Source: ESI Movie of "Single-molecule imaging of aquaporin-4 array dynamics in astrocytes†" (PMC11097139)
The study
The authors use super-resolution imaging of fixed cells and single-particle tracking in living cells to study aquaporin-4 (AQP4), a water channel that forms arrays in the astrocyte membrane, and test a β-adrenergic agonist and raised medium osmolarity.

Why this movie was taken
It illustrates the live tracking method. Cultured cortical astrocytes express GFP under an astrocyte-specific promoter (GFAP or GfaABC1D). Quantum dots carrying an antibody against the extracellular part of AQP4 are added at low density to label the cells' own AQP4. The file has no descriptive caption; the orange-yellow signal is presumably GFP and the cyan spots presumably the quantum dots. The treatment is not stated, so this may be an untreated or a treated cell. Single panel, 100 frames; the printed clock runs from 0 to 4 sec. Scale bar 25 µm.

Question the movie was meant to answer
Where are the quantum dots relative to the GFP-expressing cell, and how does each spot behave over a few seconds?

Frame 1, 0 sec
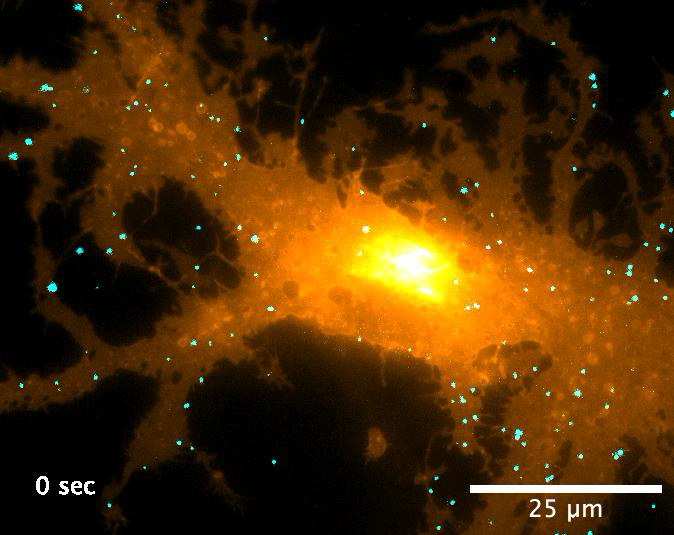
The system is a cultured cortical astrocyte and the aquaporin-4 (AQP4) in its plasma membrane. AQP4 tetramers let water cross passively along osmotic gradients. From other work, the M23 isoform assembles tetramers into orthogonal arrays, M1 limits their size, and in brain the channel is concentrated at endfeet by the dystrophin complex. Array size and anchoring should affect how far the channels diffuse, which the experiment probes by sparsely tagging native AQP4 from outside with antibody-coated quantum dots. Each dot should report one tetramer or the array containing it, while unlabelled AQP4 stays invisible.

The astrocyte is widely spread, with cytosolic GFP brightest over what is probably the thick perinuclear soma and fading into thin lamellae and branched processes. Small rings in the cytoplasm are probably vesicles or vacuoles. Quantum dots are scattered over the soma, lamellae and processes, so accessible AQP4 appears widely distributed, though this low labelling cannot map its density. Some dots lie beyond visible GFP, as in the gaps between processes; they may mark GFP-negative neighbours or very thin membrane, or be stuck to the substrate. Larger spots could be several dots together, so spot size does not measure array size. Mobility cannot be judged from one frame.

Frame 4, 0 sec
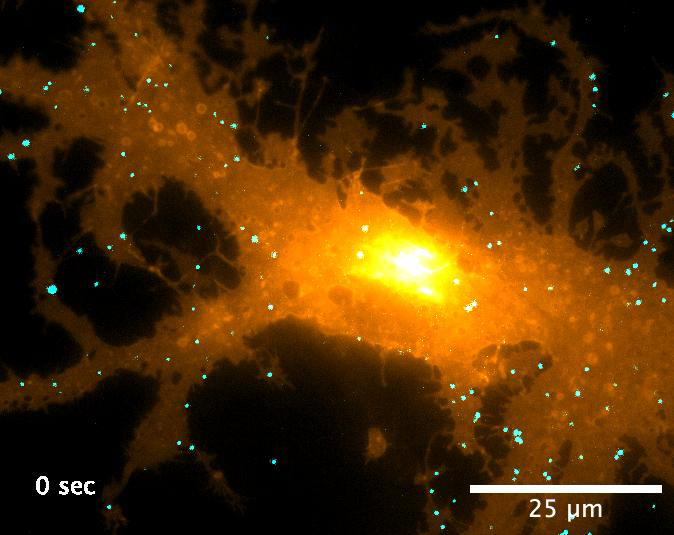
Some AQP4 is already moving laterally in the astrocyte membrane, while other labelled channels hold nearly still. If playback is real time, this interval is roughly 0.15 second. Several dots on the lamellae and processes shift by a few tenths of a micrometre in differing directions while others keep their place, which argues against stage drift. The GFP picture repeats down to its grain, so it is probably one still laid under the quantum-dot movie and cannot show whether the cell moves. Such steps fit diffusion of single tetramers or small arrays, though three steps cannot distinguish free from confined motion.

The large dot on the thin process beside a gap, and several others near the soma, barely move. They may mark large or anchored arrays, as M23-rich AQP4 tends towards immobility in other work while M1 moves more freely [PMC7762321], or they may be clumped or stuck dots. The isolated dot in the wide GFP-free gap also stays put, making substrate attachment plausible but not proving it.

Other dots dim, vanish or brighten in place, including one in a gap. Quantum-dot blinking explains this better than AQP4 insertion or endocytosis.

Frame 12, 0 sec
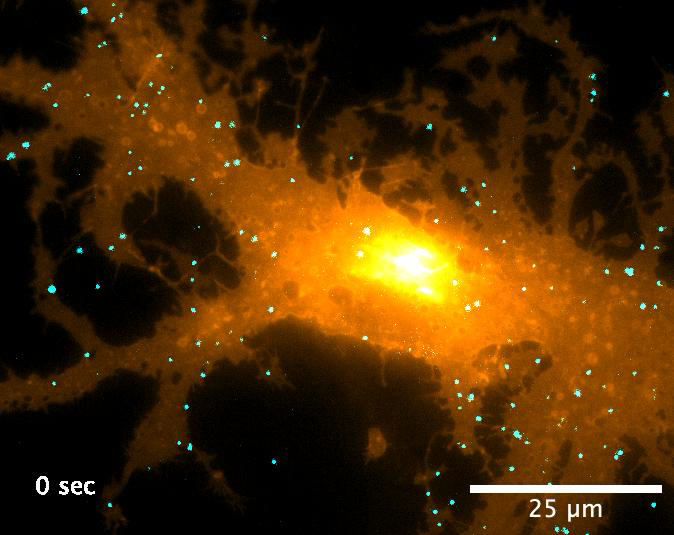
Most labelled AQP4 wanders through the astrocyte membrane while a minority of labels stays held, and over roughly 0.4 second the contrast widens: about two thirds of the dots that can be followed shift by more than a quarter of a micrometre. On the lamella near the vesicle-like rings, one dot creeps sideways in small steps for about 1 µm, while the large dot on the thin process and the one beside the next gap scarcely move. Because mobile and held dots lie close together, lateral diffusion explains the motion better than drift or a shared shift of the cell. The mobile dots probably mark single tetramers or small arrays, although free and confined motion remain hard to separate.

Two neighbouring dots on the same lamella draw together into one spot. They may simply pass within the optical resolution, or one may blink off, so this does not show arrays fusing.

Among the thin processes crossing a gap, one dot holds still and then shifts about half a micrometre. It is therefore probably on thin, GFP-poor membrane rather than stuck to the substrate. The isolated dot in the wide gap still does not move.

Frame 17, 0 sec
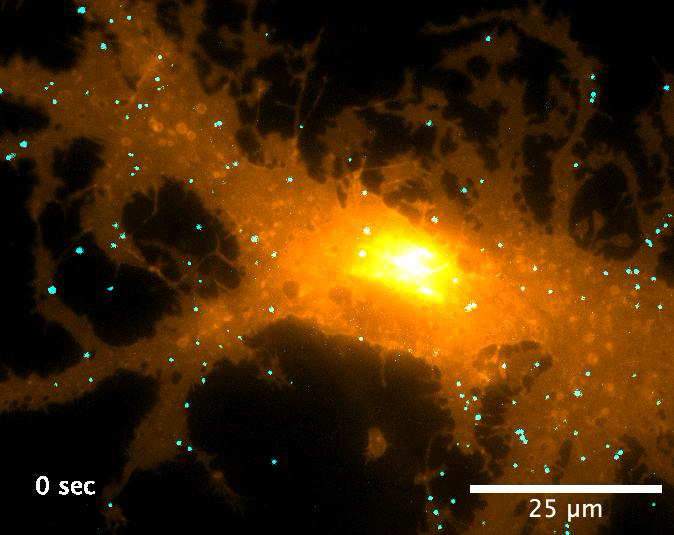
Labelled AQP4 shows a wider range of mobility over this interval, roughly 0.25 second if playback is real time. The clearest mover is a dot in a GFP-free gap, beside the large static dot on the thin process. It advances about 1.7 µm in steps of similar direction. It is therefore not stuck to the substrate, and is probably on GFP-negative or very thin membrane, although a loosely held dot drifting near the surface is possible. A handful of steps cannot distinguish a directed run from chance diffusion.

Among the thin processes in the neighbouring gap, two dots separate, one shifting about 1 µm and the other about half that in the opposite direction. Stage drift or a shared cell movement cannot explain this, so they probably mark independently diffusing channels. The large dot on the thin process and the isolated dot in the wide gap stay fixed, as before.

One dot in a gap brightens in place, and one of a pair on the lamella vanishes, again more like blinking than membrane traffic.

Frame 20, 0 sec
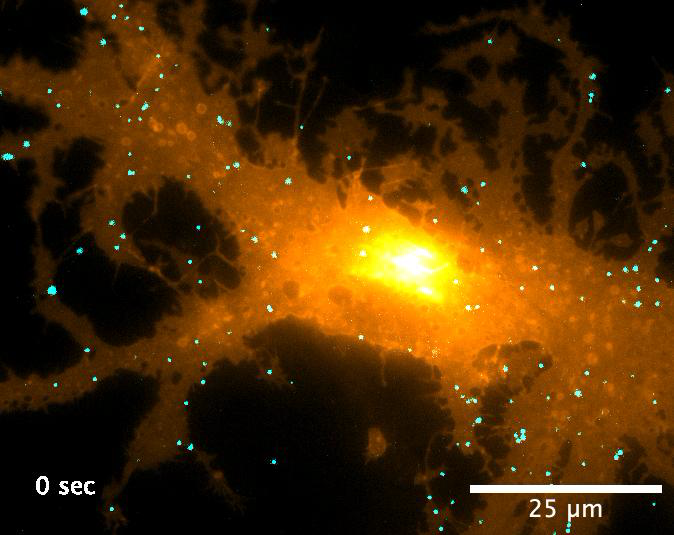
AQP4 keeps diffusing separately in different patches of the astrocyte membrane, over roughly 0.15 second if the clock is real time. On the thin process bordering the round gap far from the soma, one labelled channel advances about 1 µm in three similar steps, while dots farther out on that branch hardly shift, so no common drift carries it. With more than a hundred labels in view and a typical shift near 0.3 µm in this time, one such run is expected from the fast tail of ordinary diffusion. It need not mark an unusual tetramer or array, though a loosely held label remains possible.

On the lamella, two pairs of dots converge, one near the vesicle-like rings and one above the branched gap. As before, this could be chance crossing or blinking rather than array fusion.

The gap dot that had moved about 1.7 µm now pauses, dims and disappears. Blinking, detachment or leaving focus could each explain this, so its track cannot settle whether it was membrane-bound. The large dot on the nearby process and the isolated dot in the wide gap remain immobile.

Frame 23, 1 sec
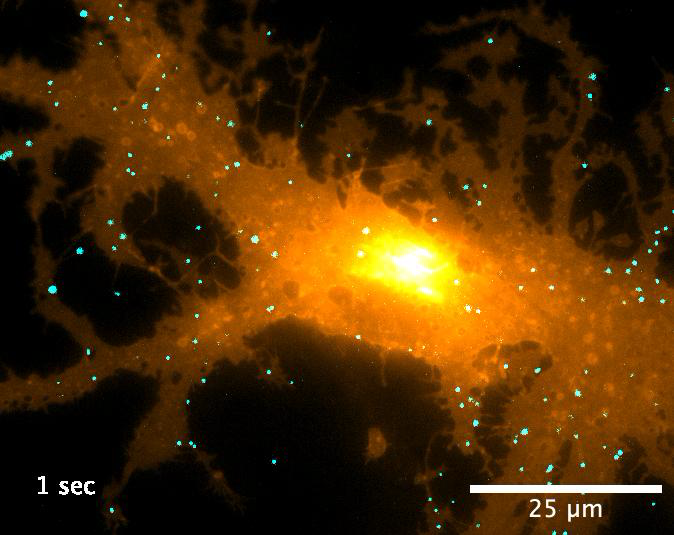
AQP4 in the astrocyte membrane remains a mix of held and mobile channels, with the clearest new evidence at the foot of the branching process. There, one labelled spot resolves into two about 0.6 µm apart, while its neighbour a little over 1 µm away barely shifts. Two channels that overlapped may be diffusing apart, or a second dot may have blinked on; array splitting is not shown.

Near the vesicle-like rings, two close dots also separate, whereas a cluster on the far lamella draws together. These opposing motions fit independent diffusion rather than drift.

A dot lights up in the gap beside the large static dot and stays nearly in place, and another appears among the lacy processes above the soma. Blinking on is the simplest explanation, though arrival from out of focus is possible.

The clock turns to 1 after 20 frames, so each frame lasts about 0.05 second and the steps seen here are real-time motion.

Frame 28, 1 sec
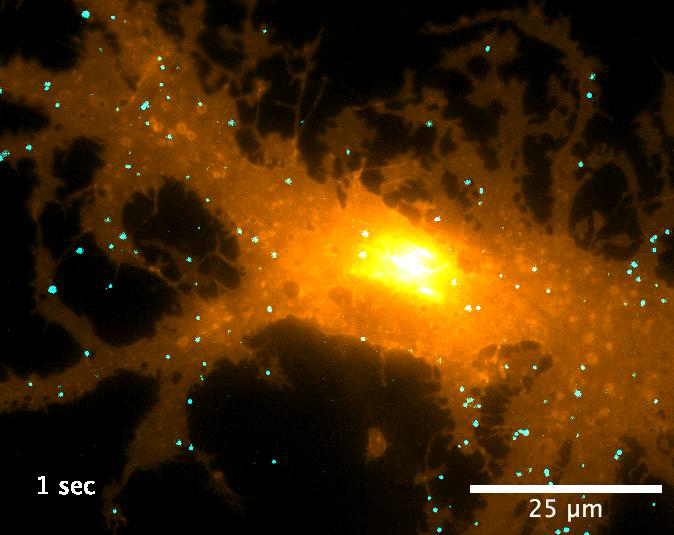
Labelled AQP4 keeps its mix of held and mobile channels over roughly 0.25 second. The dot that lit up in the gap beside the large static dot now travels about 1.3 µm, in steps of similar direction that shorten toward the end. It could be the earlier gap dot returning from a dark state, which would favour blinking over detachment. Its pace is high for this cell but not implausible for a membrane protein: quantum-dot-labelled Eag1 channels in neurons diffuse at 0.008 to 2 µm²/s [PMC2810327]. Speed alone therefore does not argue for a loosely held label, and very thin membrane or a GFP-negative neighbour both remain possible.

On the lamella between the vesicle-like rings and the branched gap, another channel also shifts about 1.3 µm, so such moves occur over GFP-filled membrane too. The large dot and the isolated dot in the wide gap stay fixed.

At the foot of the branching process, the two dots that had separated appear as one again. This reversal fits blinking or independent channels overlapping better than lasting array splitting, and does not show fusion.

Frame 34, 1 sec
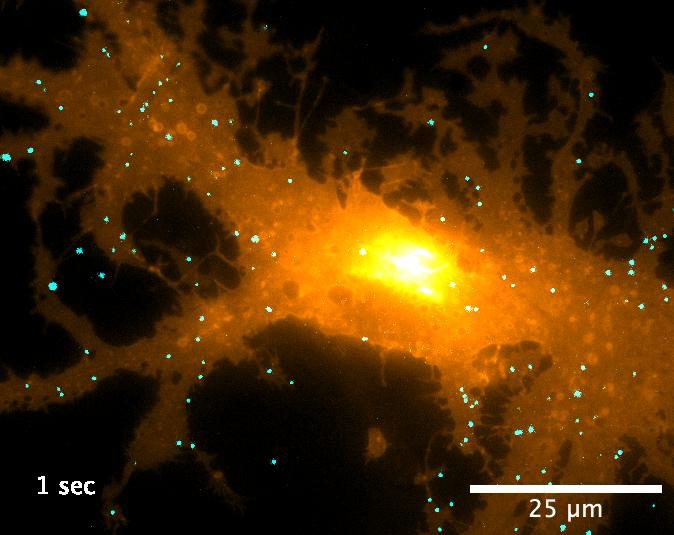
Labelled AQP4 disperses in several patches of the astrocyte over roughly 0.3 second. On the far lamella a bright spot resolves into two dots and one travels about 1.2 µm toward the cell edge. Beside the vesicle-like rings a bright cluster also resolves into separate dots, part of a loose row that could follow a membrane ridge or arise by chance. Two channels moving apart explain this more simply than an array breaking up, because nothing shows the dots shared one array.

On the other side of the rings, a barely visible label about 1.5 µm from a bright one brightens over a few frames and drifts about 0.9 µm farther away, while the bright one fades in place. It could look like one dot leaving another, but the faint label was already apart, so blinking plus diffusion suffices.

The gap dot moves about 1 µm, lingers with small reversals, then moves again. Its stop-and-go path weakens the idea of a directed run and fits diffusion with brief slowing.

The large dot on the thin process shifts about half a micrometre late on, while the isolated gap dot stays fixed, so the large one may not be as firmly held as earlier notes implied.

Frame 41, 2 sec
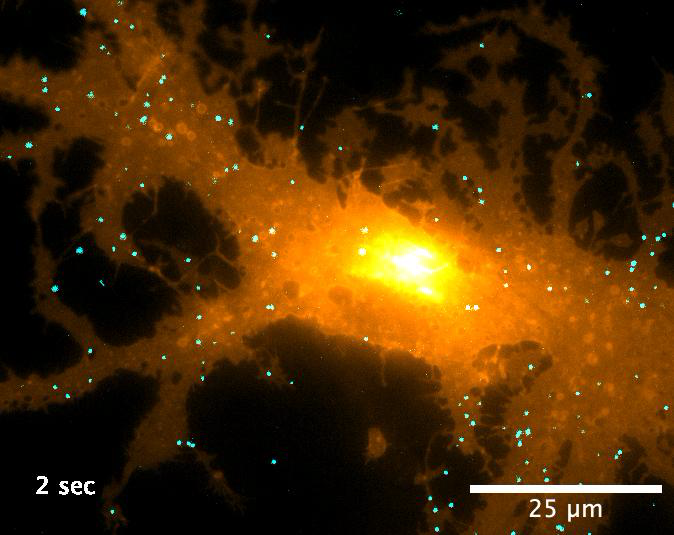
Labelled AQP4 in the gap now reverses course, which fits diffusion better than transport in one direction. Over about 0.35 second the gap dot moves roughly 0.6 µm, pauses, then travels about 1.5 µm back and fades. The fading could be blinking or loss of focus, and where it is attached remains uncertain.

The large dot on the thin process creeps another half micrometre or so while its neighbour on the fine strand stays put, so it marks a slow rather than fully fixed object. It then shrinks abruptly between two frames, probably because some of several clustered quantum dots went dark, or one dimmed; this does not show an array losing channels.

Other AQP4 stays within small areas. Dots light up near the vesicle-like rings and at the edge of the branched gap, then barely move, as expected for blinking on held channels. The foot of the branching process again shows a third dot, supporting blinking or overlap there. The isolated gap dot remains fixed.

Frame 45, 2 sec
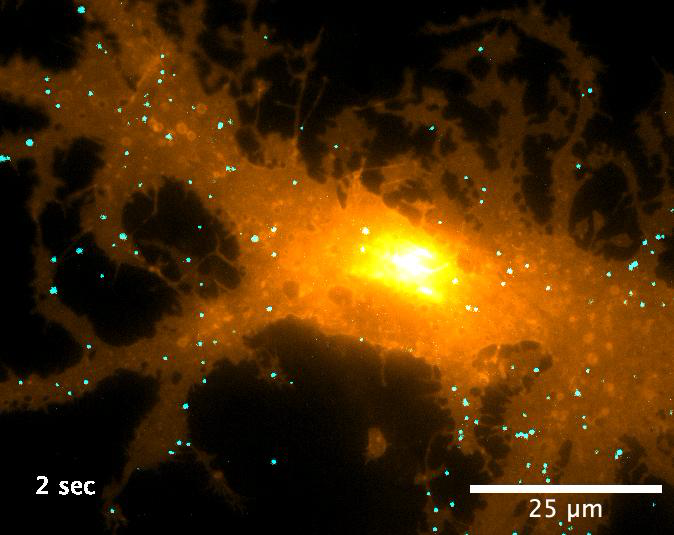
Labelled AQP4 keeps the same split between held and mobile channels over roughly 0.2 second, and two dots that had faded come back. The large dot on the thin process brightens strongly for two frames, then shrinks again almost in place. This reversible change strengthens the case for blinking in a quantum dot or small cluster, and argues against an array losing channels.

The gap dot also recovers from a faint trace and moves about 0.9 µm. Its earlier fading was therefore probably blinking or brief defocus rather than detachment, if this is the same dot, though where it is attached remains uncertain.

Several dots light up and then stay nearly still: one farther up the thin process, one at the edge of the branched gap and one on the branching process. Blinking on over slow or held channels is the simplest explanation. Nearby labels on the lower process shift by about half a micrometre by differing amounts, consistent with slower, independent diffusion in the membrane. The isolated gap dot remains fixed.

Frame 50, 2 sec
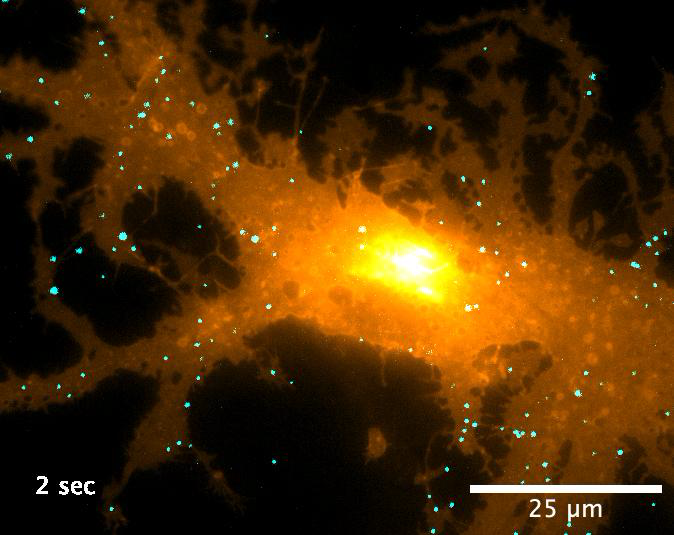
Labelled AQP4 still divides into held and mobile channels over about five frames, roughly 0.25 second, and the moving ones mostly creep rather than jump. On the far lamella, one dot drifts more than half a micrometre toward the cell edge while its close neighbour blinks off. Another, between the vesicle-like rings and the branched gap, moves about 0.8 µm in small steps. A second dot lights up about 2 µm from it and then barely moves. Held labels elsewhere do not shift, so lateral diffusion in the membrane remains the likeliest cause, and these movers are ordinary company: about 70 percent of followed labels shift by more than a quarter of a micrometre.

At the foot of the branching process, three labels stay lit together; the outer one creeps about 0.6 µm while the central one holds. A held label blinks back on near the end of the distant thin branch beyond the soma. One dot among the lacy processes goes dark, while another there shifts about half a micrometre.

The dot in the gap beside the thin process now stays within about half a micrometre, consistent with stop-and-go motion if it is the earlier traveller. The isolated gap dot remains fixed.

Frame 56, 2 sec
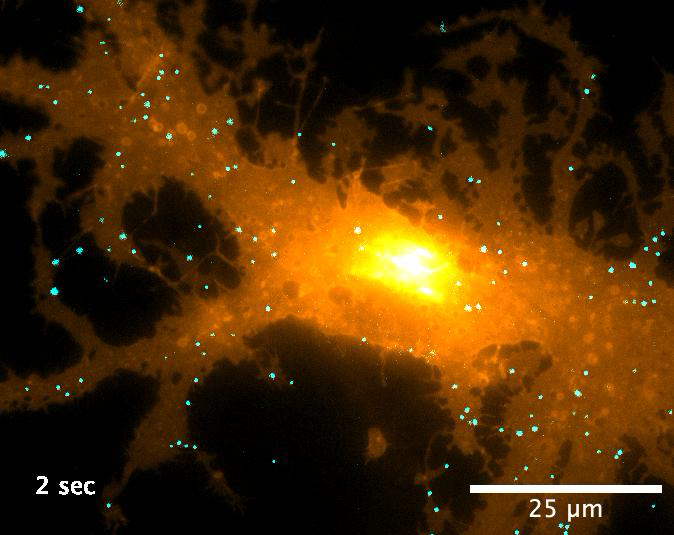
AQP4 on the far lamella mostly drifts slowly, while several held labels change brightness, over about 0.3 second. Near the lamella's outer edge, one labelled channel moves about 0.8 µm in small steps, and a second dot then appears about 0.8 µm away. Either two overlapping channels parted or a dark dot blinked on; as before, array splitting is not shown.

The bright dot near the vesicle-like rings dims while shifting about half a micrometre. Two large dots, one at the edge of the branched gap and one toward the soma, shrink without moving much, as expected if clustered quantum dots go dark. Another dot lights up inside the branched gap and holds still, so its label is held, on thin membrane or on the substrate.

Among the lacy processes above the soma, two dots close from nearly 3 µm to about 1 µm, if their identities are preserved, consistent with independent diffusion. The earlier traveller in the gap stays confined to about 0.5 µm, and the isolated gap dot remains fixed.

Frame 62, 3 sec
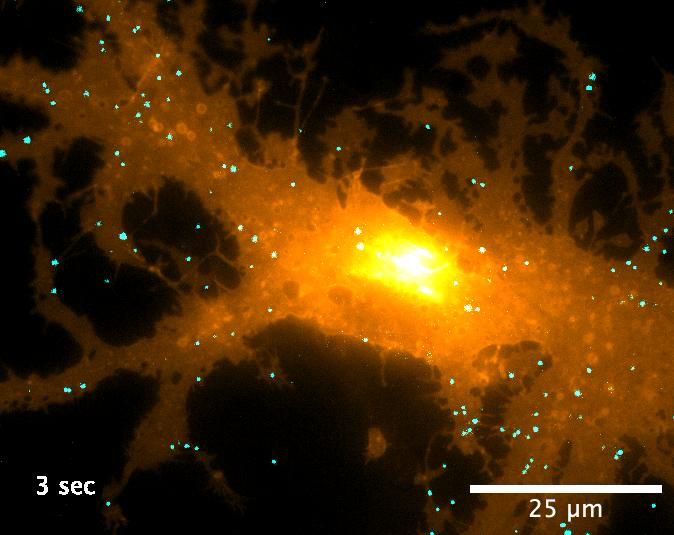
Labelled AQP4 on the GFP-filled processes keeps diffusing locally over about 0.3 second, while held labels mainly blink. On the long process below the branched gap, two dots close from about 1.5 to 0.5 µm in small steps, while a third shifts less. Labels held elsewhere stay put and the spacing between these dots changes, so this fits independent channels moving within one stretch of membrane, and their approach does not show arrays joining.

At the foot of the branching process, some dots in the row go dark and then one returns almost in place. This supports the earlier reading of several closely spaced, held or slow labels there. Higher on that process, a dot creeps about 0.5 µm before vanishing. A bright, nearly still dot on the fine strand bordering the gap also disappears within one frame; abrupt loss without prior travel favours blinking, although detachment remains possible.

The earlier traveller in the gap brightens and dims but stays within about half a micrometre. The isolated gap dot remains fixed.

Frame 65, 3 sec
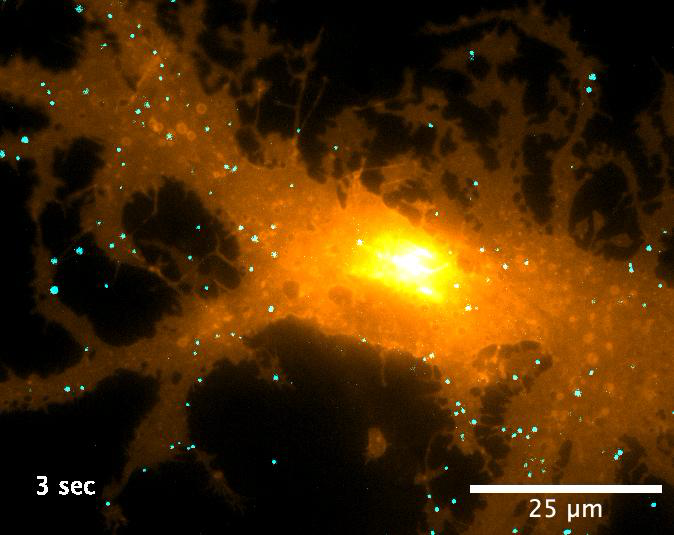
Held AQP4 labels change brightness far more than position in this interval, roughly 0.15 second. On the fine strand bordering the gap, a dot is absent, then reappears and brightens over successive frames at the site, to within about 0.1 µm, where one vanished before. This exact return favours blinking over detachment. A dot lower on the neighbouring thin process also grows in place while the large one across the strand dims. Opposite changes in labels that stay put fit independent quantum-dot fluctuations, not channels joining or leaving arrays.

Diffusion continues in the rest of the population, about half of which shifts by more than a quarter of a micrometre. A faint dot beside the dimming one brightens while creeping about 0.7 µm, and the earlier traveller in the gap shifts a similar distance, then stops. On a distant branch beyond the lacy processes, a label lights up and moves about 1 µm in the next frame, so it may be a more mobile channel, though one step proves little and two labels may be involved. The isolated gap dot remains fixed.

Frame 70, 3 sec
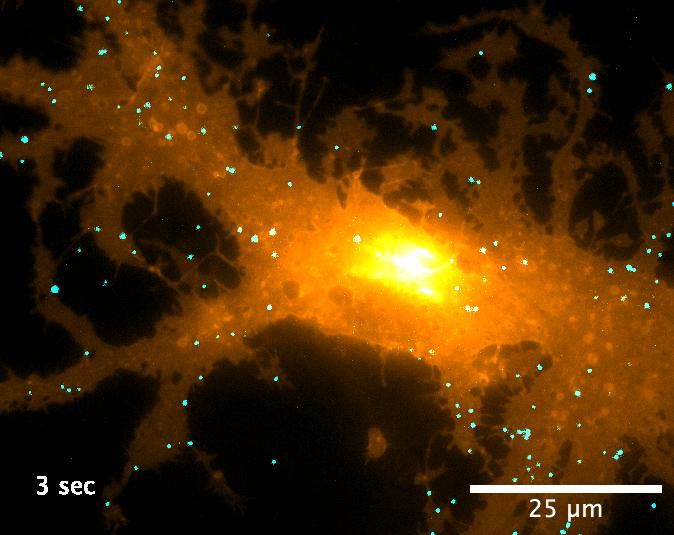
Held AQP4 labels go dark or dim in several places in this interval, about 0.25 second, while diffusion continues beside them. On the thin process by the gap, the upper of two labels fades within a frame or two and flickers back faintly near the same spot, while the larger one below it stays bright and in place. The label on the fine strand keeps shining and then dims abruptly at the end. Return at one location favours blinking over detachment or endocytosis.

Above the branched gap, a loose row of three dots disappears one after another. The first creeps almost 1 µm before going dark and the other two barely move, so loss of signal does not track mobility. Such gaps would cut short the trajectories used to estimate diffusion.

On the far lamella, one channel drifts about 0.7 µm in small steps, and a label beyond the lacy processes shifts about 1.2 µm. Two dots beside the branched gap become one, but one of them was fading, so array fusion is not shown. The isolated gap dot remains fixed.

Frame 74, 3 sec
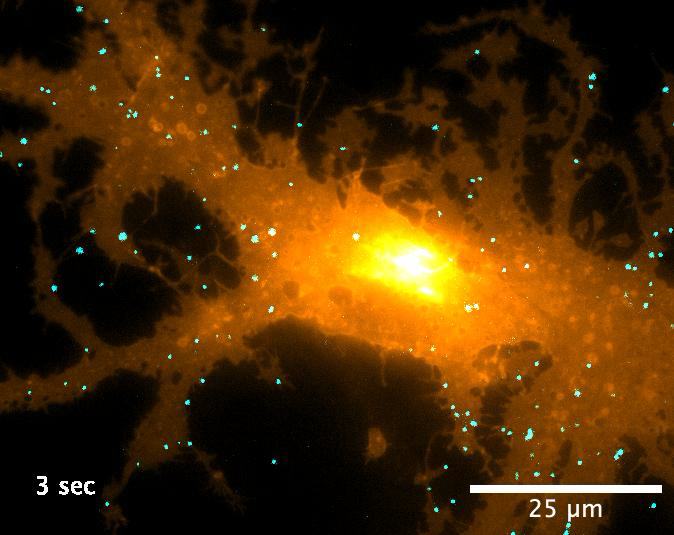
Held AQP4 labels keep switching brightness over about 0.2 second, while most other labels keep creeping by a few tenths of a micrometre. On the fine strand by the gap, one label brightens sharply within a frame without moving, and the large dot on the thin process dims over the next frames. The lack of visible travel between them argues against exchange of channels; independent quantum-dot fluctuations are enough. A third label at the upper end of the strand fades to a trace and recovers about 0.7 µm away, so slow diffusion probably continued while it was dim.

The isolated gap dot almost disappears for one frame and returns at the same spot. Such blinking fits a single quantum dot better than a large clump, though its fixed position still leaves substrate attachment possible.

On the process below the branched gap, two labels light up together and barely move; one then goes dark. On the distant branch, two dots close from about 1.9 to 1.3 µm, consistent with local diffusion.

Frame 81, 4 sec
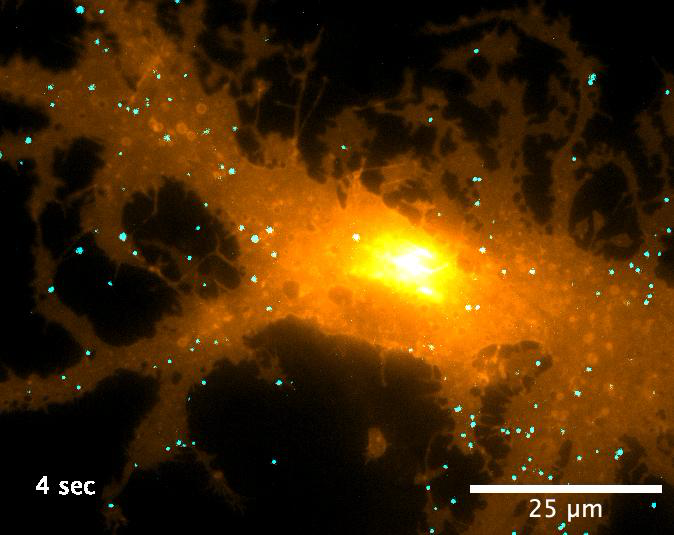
Labelled AQP4 at the foot of the branching process stays in a small patch while individual dots switch on and off, over about 0.35 second. The central held dot, faint at first, brightens in place. Another lights up between its neighbours, fades, and reappears about 0.6 µm away. This strengthens the reading of several slow or held channels with blinking labels, and the changing count does not show arrays joining or splitting. Higher on that process, a steady dot goes dark abruptly and only flickers faintly near its site, so blinking is likelier than endocytosis.

The gap traveller, if it is the same dot, resumes moving after its confined spell: it creeps across the gap, then steps almost 1 µm sideways to that path within one frame, as expected for stop-and-go diffusion. On the lamella beyond the soma, a bright spot gives way to smaller close dots, probably overlapping labels separating or blinking. The isolated gap dot remains fixed.

